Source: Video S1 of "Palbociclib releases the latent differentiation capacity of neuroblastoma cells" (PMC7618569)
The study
Neuroblastoma is a childhood tumour arising from neural crest-derived cells. The authors treat human neuroblastoma cell lines with palbociclib, which blocks the cell-cycle kinases CDK4 and CDK6, and examine cell division, cell state, gene expression and chromatin.

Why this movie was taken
It follows one adrenergic-type line, SK-N-BE(2)C (MYCN amplified, TP53 mutant, 1p loss), live during treatment. Two panels play side by side: left, DMSO (the vehicle control); right, PB (palbociclib; 1 µM is the dose used in the paper's cell culture experiments). The images are greyscale transmitted-light views of living cells in plate wells from an Incucyte system; no fluorescent marker is described. The methods give one image every 6 h for 5 days, with videos stabilised afterwards and exported at 10 frames per second. The printed clock runs from 0d 0h 0m to 5d 0h 0m. Scale bar 400 µm. The two panels show different fields of cells.

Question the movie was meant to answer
How do the number, shape, arrangement and survival of the cells compare over five days with palbociclib and with vehicle alone?

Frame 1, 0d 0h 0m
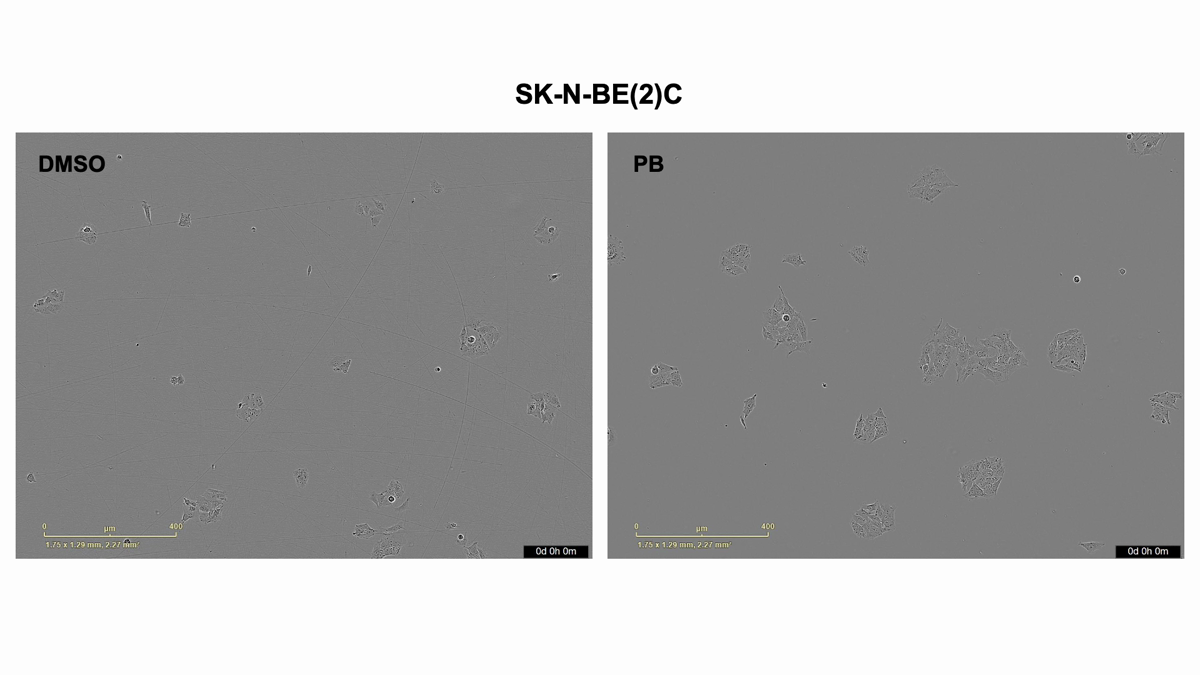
SK-N-BE(2)C cells are transformed relatives of the neural crest cells that build the sympathetic nervous system, held in a proliferating, immature adrenergic state. Amplified MYCN pushes them toward S phase, and mutant TP53 removes a major brake. To pass the G1 checkpoint, cyclin D with CDK4/6 normally phosphorylates RB, which releases E2F to switch on DNA-replication genes. Palbociclib blocks that kinase step, so cells with working RB should stall in G1 while remaining alive. The movie tests whether they do, and whether stalled cells also change shape, as neuroblasts leaving the cycle can when they differentiate.

At time zero both cultures are sparse, adherent and mostly healthy-looking. The cells sit in separate islands, flat and polygonal with short pointed corners and no long neurites, pressed against their neighbours. Such islands probably grew from one or a few founders, though clumped seeding could also produce them. A few round, refractile cells sit on or between islands; they could be mitotic, loosely attached or dying, and one frame cannot separate these.

The palbociclib field starts with larger islands, many of roughly ten or more cells, whereas vehicle cells are mostly singles and small groups. No drug effect can be inferred yet, and growth must be judged against each field's own start.

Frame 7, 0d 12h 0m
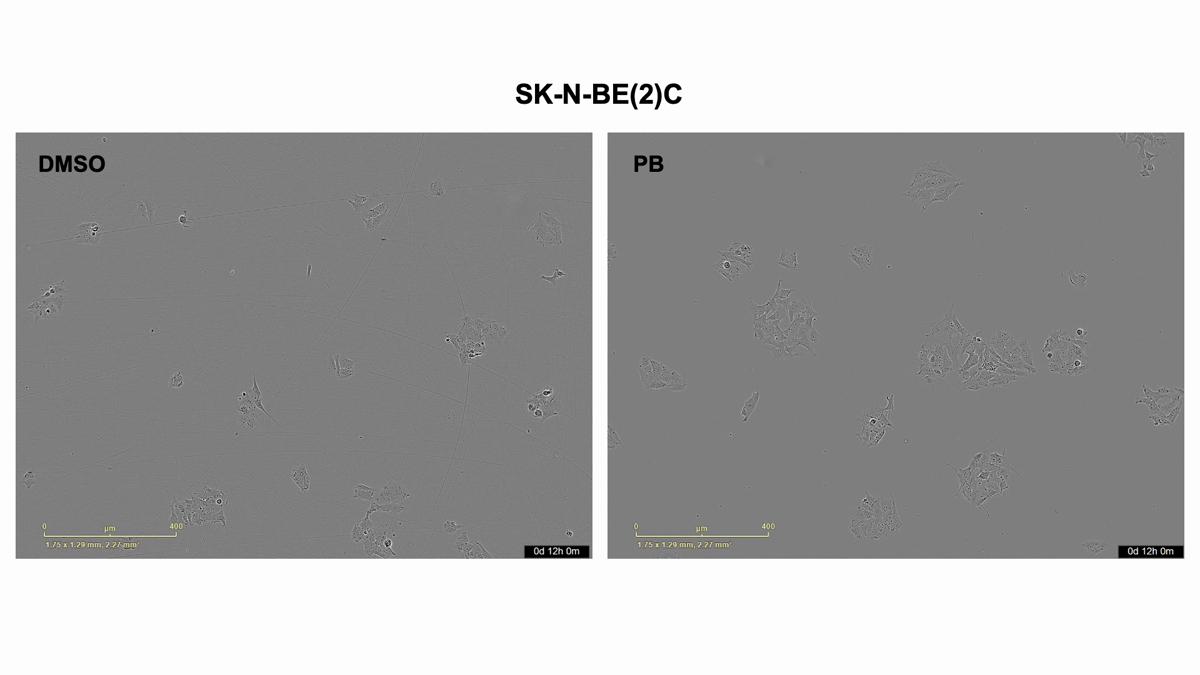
Both cultures are still active and growing slightly, with no clear drug effect at 12 h. Palbociclib blocks entry into S phase, but cells already past the G1 checkpoint can finish replication and divide, so an early block need not stop mitosis at once. Consistent with this, several treated cells round up in one lobe of the large double island at 6 h. By 12 h that lobe is flat and well filled again, while three round cells appear in the neighbouring island. Mitosis probably explains much of this, since it lasts about an hour and would fall between 6 h images, but no division is caught directly and some round cells could be dying.

The lone round cell in the treated field has spread by 6 h, so it was alive, perhaps newly settling or just divided. Vehicle islands also enlarge modestly and contain round cells.

Some treated island-edge cells extend thin processes, which have partly changed or withdrawn by 12 h in the double island. These look like exploratory protrusions rather than established neurites.

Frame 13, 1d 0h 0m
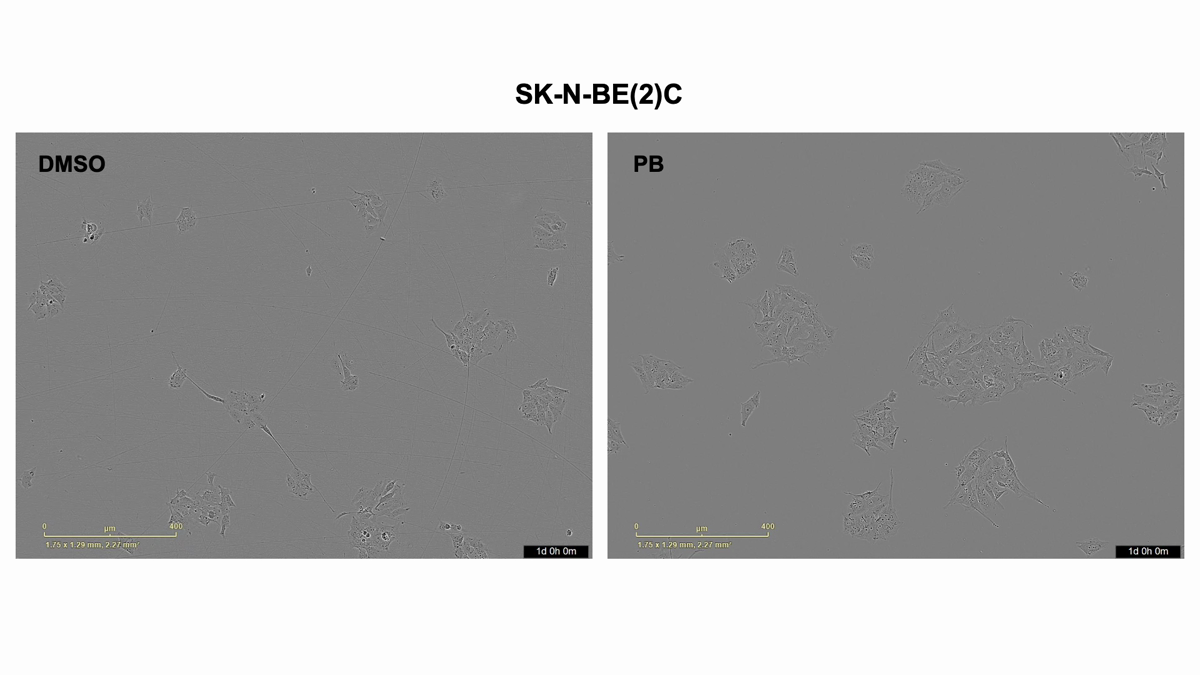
Rounding is becoming rare in the palbociclib culture, as expected if fewer cells now enter mitosis while those already past G1 finish. Of the three round cells in the island beside the double island, most are gone by 18 h as that island flattens and spreads, which favours completed division over death. Almost none remain anywhere in the treated field at 24 h, while several vehicle islands still hold them. Counts this small, sampled every 6 h, only hint at arrest, and cell cover has so far grown equally in both fields, about 1.4-fold.

Not every refractile vehicle cell is dividing. One small outlying island, still spread at 12 h, has collapsed by 18 h into a clump of bright fragments that is still contracted at 24 h, which looks like death or detachment without any drug.

Treated cells are still spreading: the neighbouring island reaches the double island and joins it by 24 h. Cells at the edge of the lower treated island now hold out tapering processes that lengthen from 18 to 24 h, so some protrusions are less fleeting than I suggested. Vehicle cells also stretch long processes between small groups, so this is not yet a drug-specific sign of differentiation; it could equally be migration.

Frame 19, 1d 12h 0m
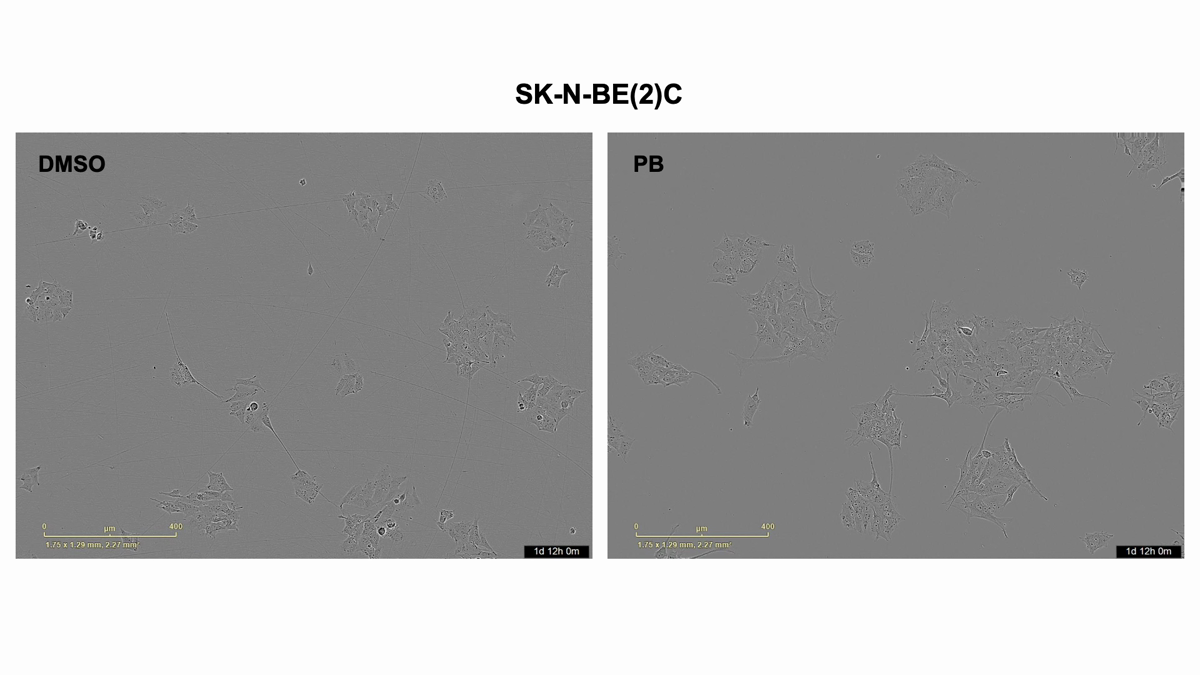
The palbociclib-treated cells are now reaching across open ground and linking islands, while their numbers show no obvious surge. By 30 h a slender process joins the two islands at the lower left, and another connects the large merged island to the one below it. Both persist at 36 h, when the left-hand island also sends out a long, curved process, and the elongated edge cell of the upper-left island, already stretching out at 24 h, ends in a broad, fan-like tip. Such extensions probably need microtubule support and firm adhesion at the tip, but vehicle cells also keep long links, so differentiation is not established.

Vehicle cells still appear to be cycling: a small cell near the central group rounds at 30 h and is spread again by 36 h, while round cells come and go in larger islands. This fits mitosis, though no daughters are resolved.

A few refractile cells also appear in the treated islands, so arrest may be incomplete. Two compact bright bodies in the merged island stay in place from 24 to 36 h, too long for ordinary mitosis, and are probably dying or loosely attached cells. There is no widespread death.

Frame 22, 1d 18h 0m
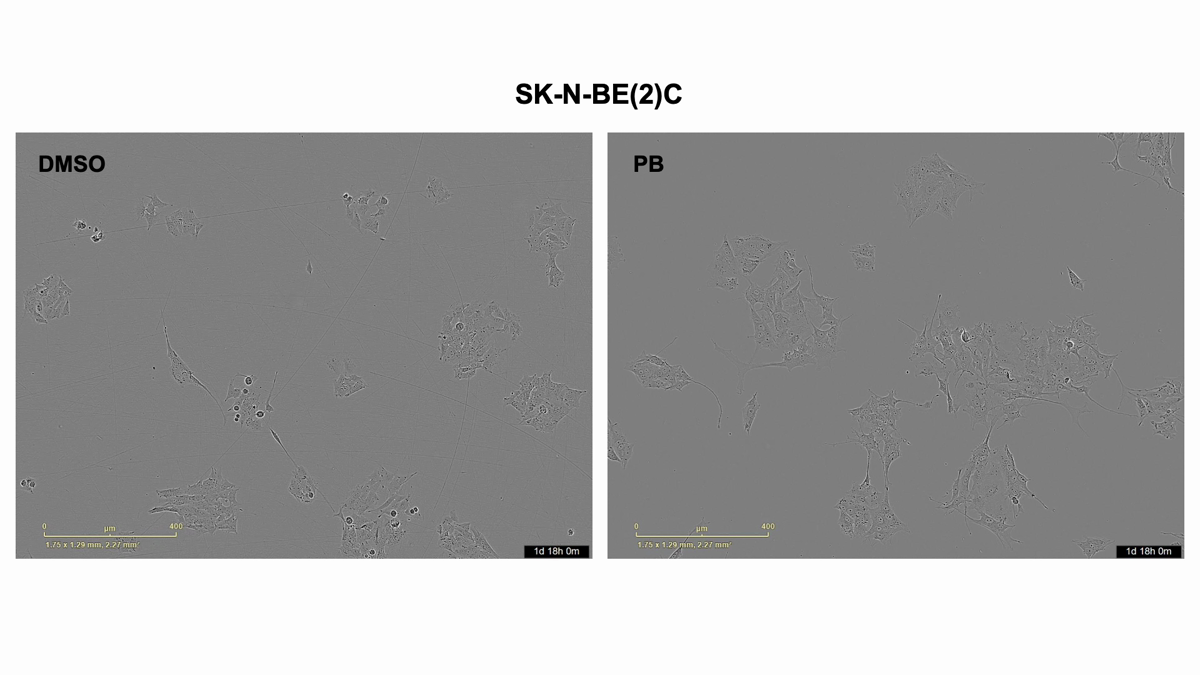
The vehicle culture now looks clearly more mitotic than the palbociclib culture, as expected if vehicle cells keep phosphorylating RB and entering S phase. The central vehicle group goes from one conspicuous round cell to about five or six, and round cells also appear in the upper and lower islands. Some sit as touching pairs, possibly new daughters, although the smallest, darkest ones could be dying. In the right-hand island the earlier round cells are replaced by a flatter, fuller sheet, which favours division followed by respreading.

The palbociclib-treated islands hold only a few refractile cells despite containing many cells, so they grow mainly by spreading and joining. The two upper-left islands have closed their gap, and elongated cells now broaden the lower-left bridge.

Vehicle links prove labile: an elongated cell has pulled away from the central group while its process still reaches the island below, and the neighbouring link has let go. That looks like migration, so long processes alone do not indicate differentiation.

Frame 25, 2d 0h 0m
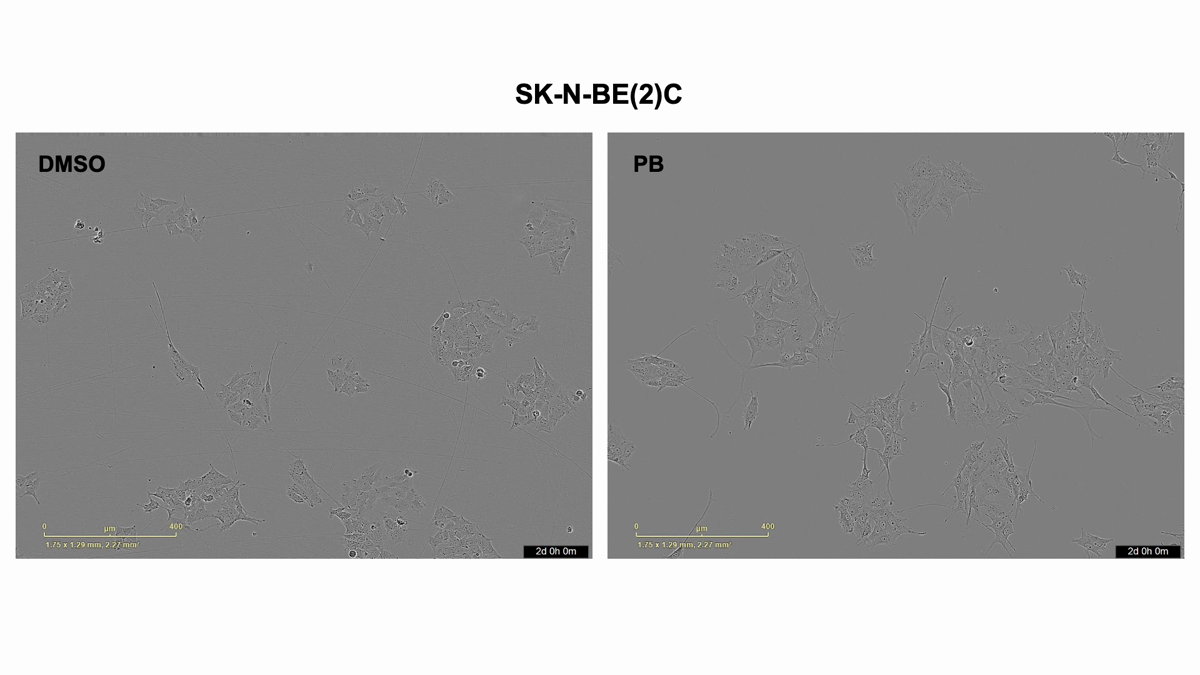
Vehicle cells are completing a round of division, and its products are staying attached. The central group's five or six round cells have mostly given way to a larger, flatter sheet, with one dark clump left that may be dead. The uppermost island has also lost its round cells and filled out. Respreading at this scale favours mitosis over death, while new round cells, some paired, appear in the two right-hand islands, so cycling continues without synchrony.

The palbociclib culture shows no comparable turnover. Only a few refractile cells remain, and the islands are changing mainly by cell movement and shape change. Slender, elongated cells now line the lower right edge of the merged island and reach toward its neighbour, but the lower island has lost its upward link, so treated bridges are labile too. Vehicle cells also lengthen, including a bipolar cell beside the central group, so elongation still does not establish differentiation.

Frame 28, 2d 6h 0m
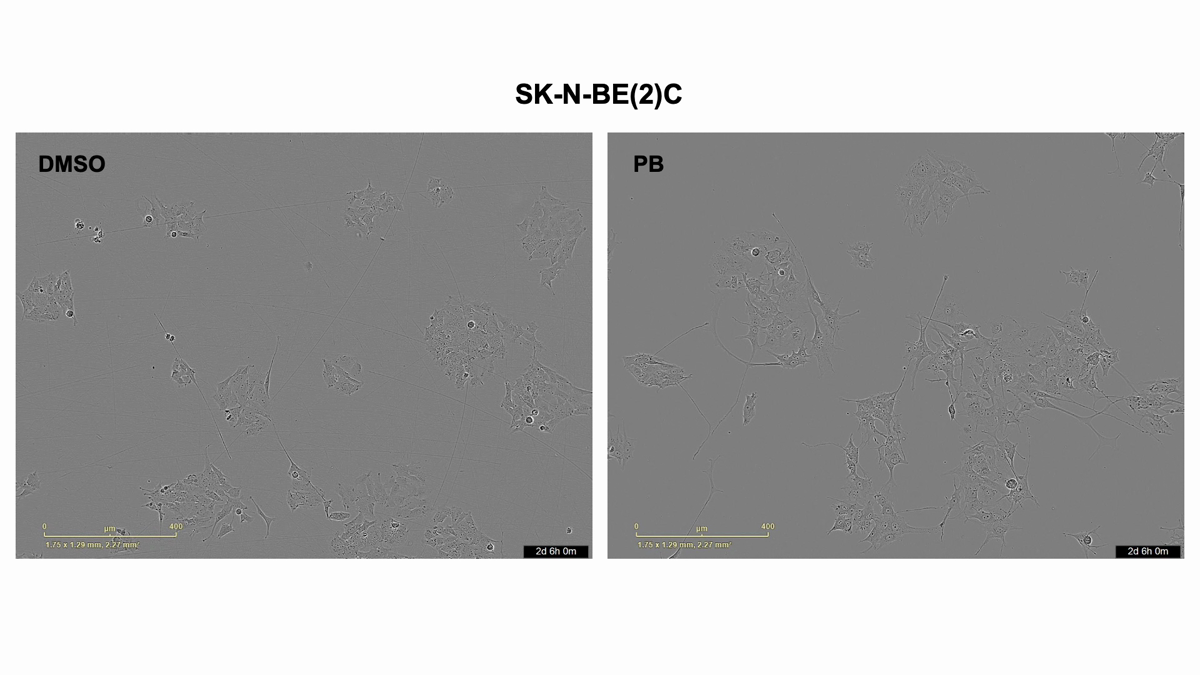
Palbociclib has not silenced division completely: several treated cells round up in this interval, two in the upper-left island, one in the right part of the merged island and a large one in the lower island. Some cells probably escape a partial G1 block or cross the checkpoint late, although the large round cell could also be dying. The contrast in rounding between the cultures is therefore weaker than at 48 h.

Vehicle cells keep cycling. The large right-hand island replaces most of its edge cluster of round cells with flat sheet and gains a new round cell inside, as expected of asynchronous division. The central group's dark clump persists, now at its edge, which supports debris or a dead cell.

Both cultures remodel their contacts. The elongated vehicle cell shortens into a compact patch, still trailing a long process, while another process now links the central group to cells below. The lower treated island reaches up to the merged island again. Not all treated processes are this changeable: the left-hand island has kept a long process on each side since 36 to 48 h, and a thin one from the upper of the two lower-left islands has lengthened since 42 h. Vehicle processes can also last, so neurite-like growth is possible but unproven.

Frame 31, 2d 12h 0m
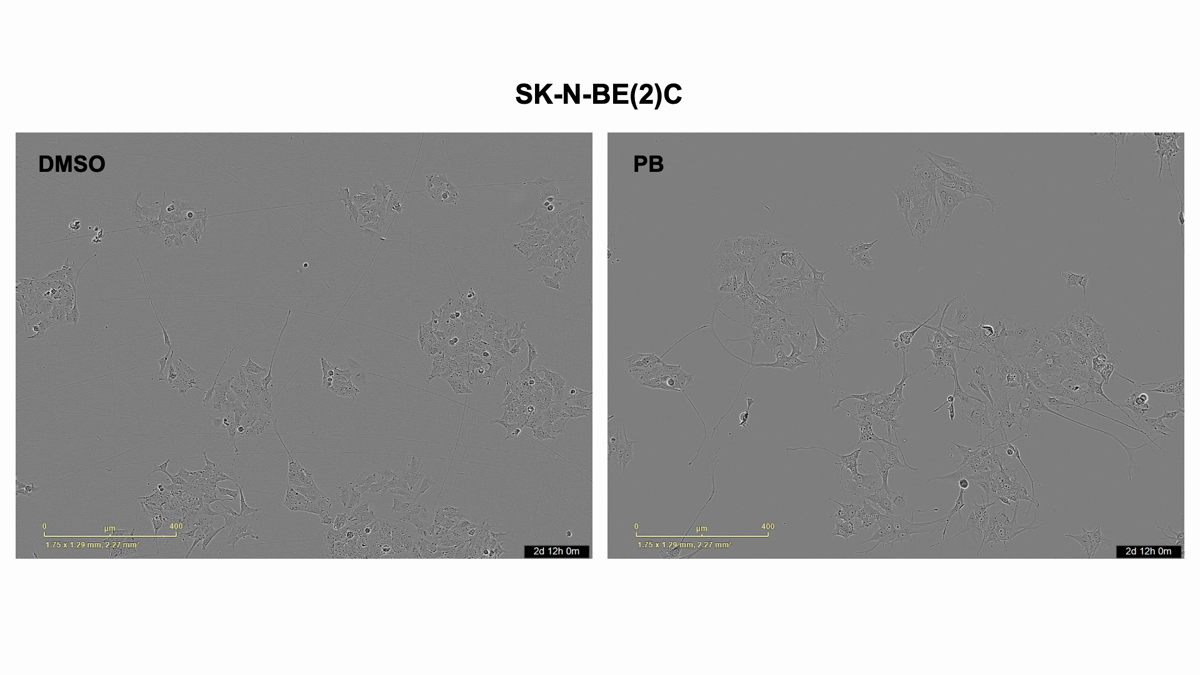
Vehicle cells appear to be entering another burst of mitosis. About half a dozen round cells now dot the large right-hand island, and others appear in the leftmost island and in the small group between centre and right. The large island is also closing on its lower neighbour, so division and spreading are joining separate colonies.

Some palbociclib-treated cells still seem able to divide. The large round cell in the lower island is gone, the upper-left island has mostly flattened, and the round cell at the bottom right gives way to a flat, multipointed group. Mitosis could explain this, though no daughters are resolved. Other treated cells round up, while one isolated cell becomes compact and refractile, possibly dying.

Treated cells keep very long processes on the merged island's lower right side. One forked end reaches farther out, while a beaded process at the upper left has withdrawn. The longer-lived ones hint at neurite-like growth, but vehicle cells around the central group also elongate, so differentiation remains unproven.

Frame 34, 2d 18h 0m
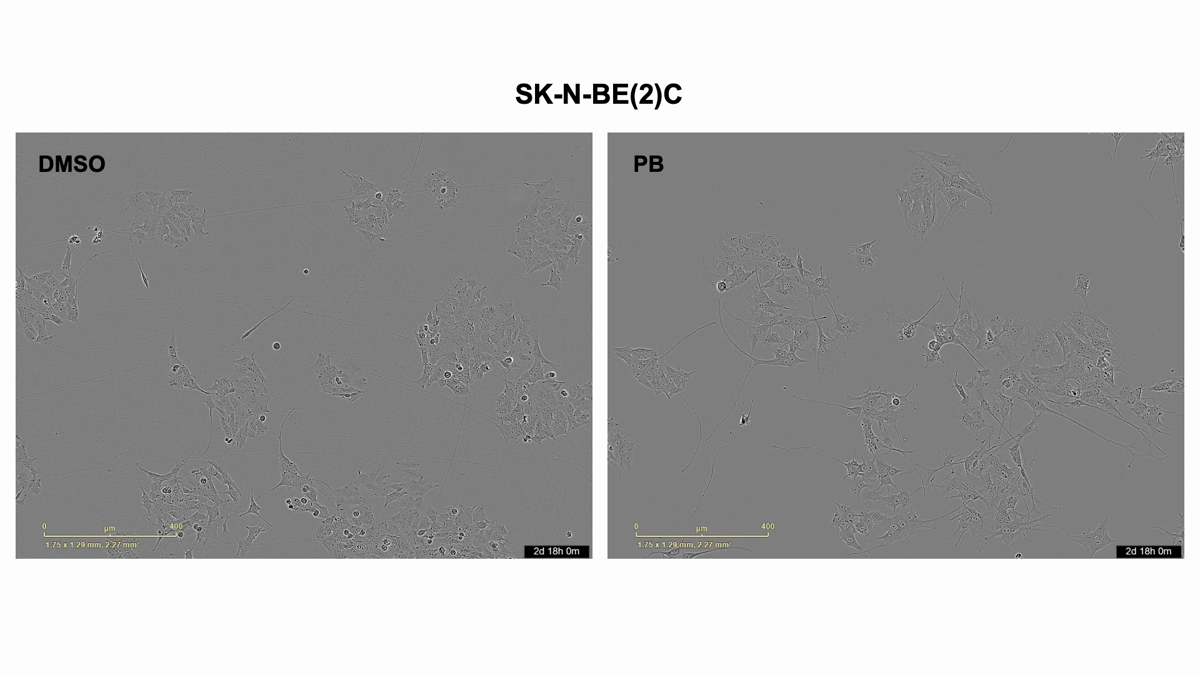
Vehicle cells are finishing one wave of mitosis while others enter the next. The interior of the large right-hand island, dotted with round cells at 60 h, is now mostly flat sheet, as expected if daughters have respread, and new round cells sit along its left and lower edges. Around a dozen more dot the bottom colony, so cycling is sustained but asynchronous. Having started with about two-thirds of the treated cover, vehicle cells have now drawn level or slightly ahead, at somewhat more than a quarter of the field.

Palbociclib-treated cells show far fewer round forms at this matched cover, consistent with partial G1 arrest. Single round cells appear beside the upper-left island and in the upper of the two lower-left islands, while several earlier ones are gone, so some division may continue. The isolated cell is now a small refractile body with a thin strand beside it; dying and abnormal division are both possible.

Long treated processes persist at the merged island's lower right, and the thin process from the lower-left islands has roughly doubled since 42 h, to about 220 µm, as a growing neurite might. In vehicle, a spindle-shaped cell, probably the one reaching up from the central group, now lies free, which fits migration.

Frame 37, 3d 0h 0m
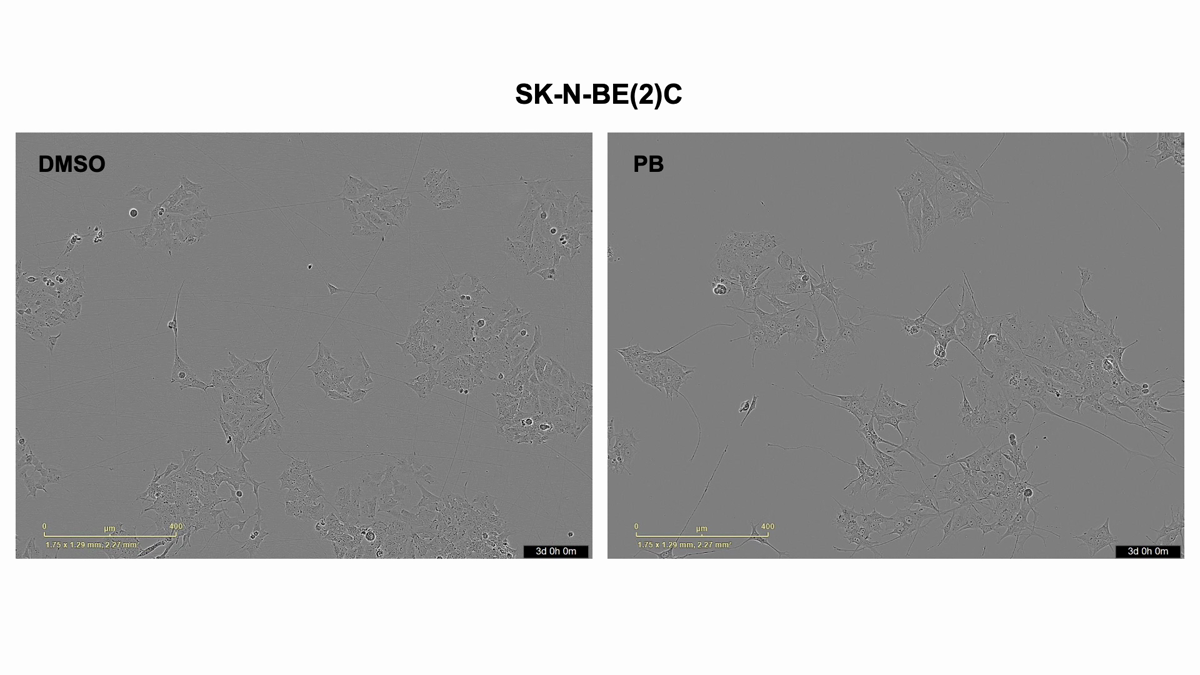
Vehicle cells are completing another wave of mitosis, and the survivors are rejoining the sheet. Most of the dozen or so round cells in the bottom colony have given way to flat cells, as have those on the left edge of the large right-hand island. The patch beside the bottom colony has swapped its rim of round cells and long upward process for a broader, compact sheet, as expected if daughters respread. New round pairs and one large round cell show that cycling continues. The large island and its lower neighbour now form one colony, so growth is closing the open ground.

Palbociclib-treated cells still remodel more than they multiply, although arrest looks incomplete. The round cell beside the upper-left island is now a refractile cluster, either dividing or dying. The one in the upper of the lower-left islands is gone, leaving slender, elongated cells, and several others have appeared elsewhere. At the isolated cell's site a slender spindle now lies beside the refractile body, so at least one cell there is spread and probably alive, while its round partner may be dying or about to respread.

The free vehicle spindle has left its site; a cell nearby with a long forked process may be it, so elongation again fits migration.

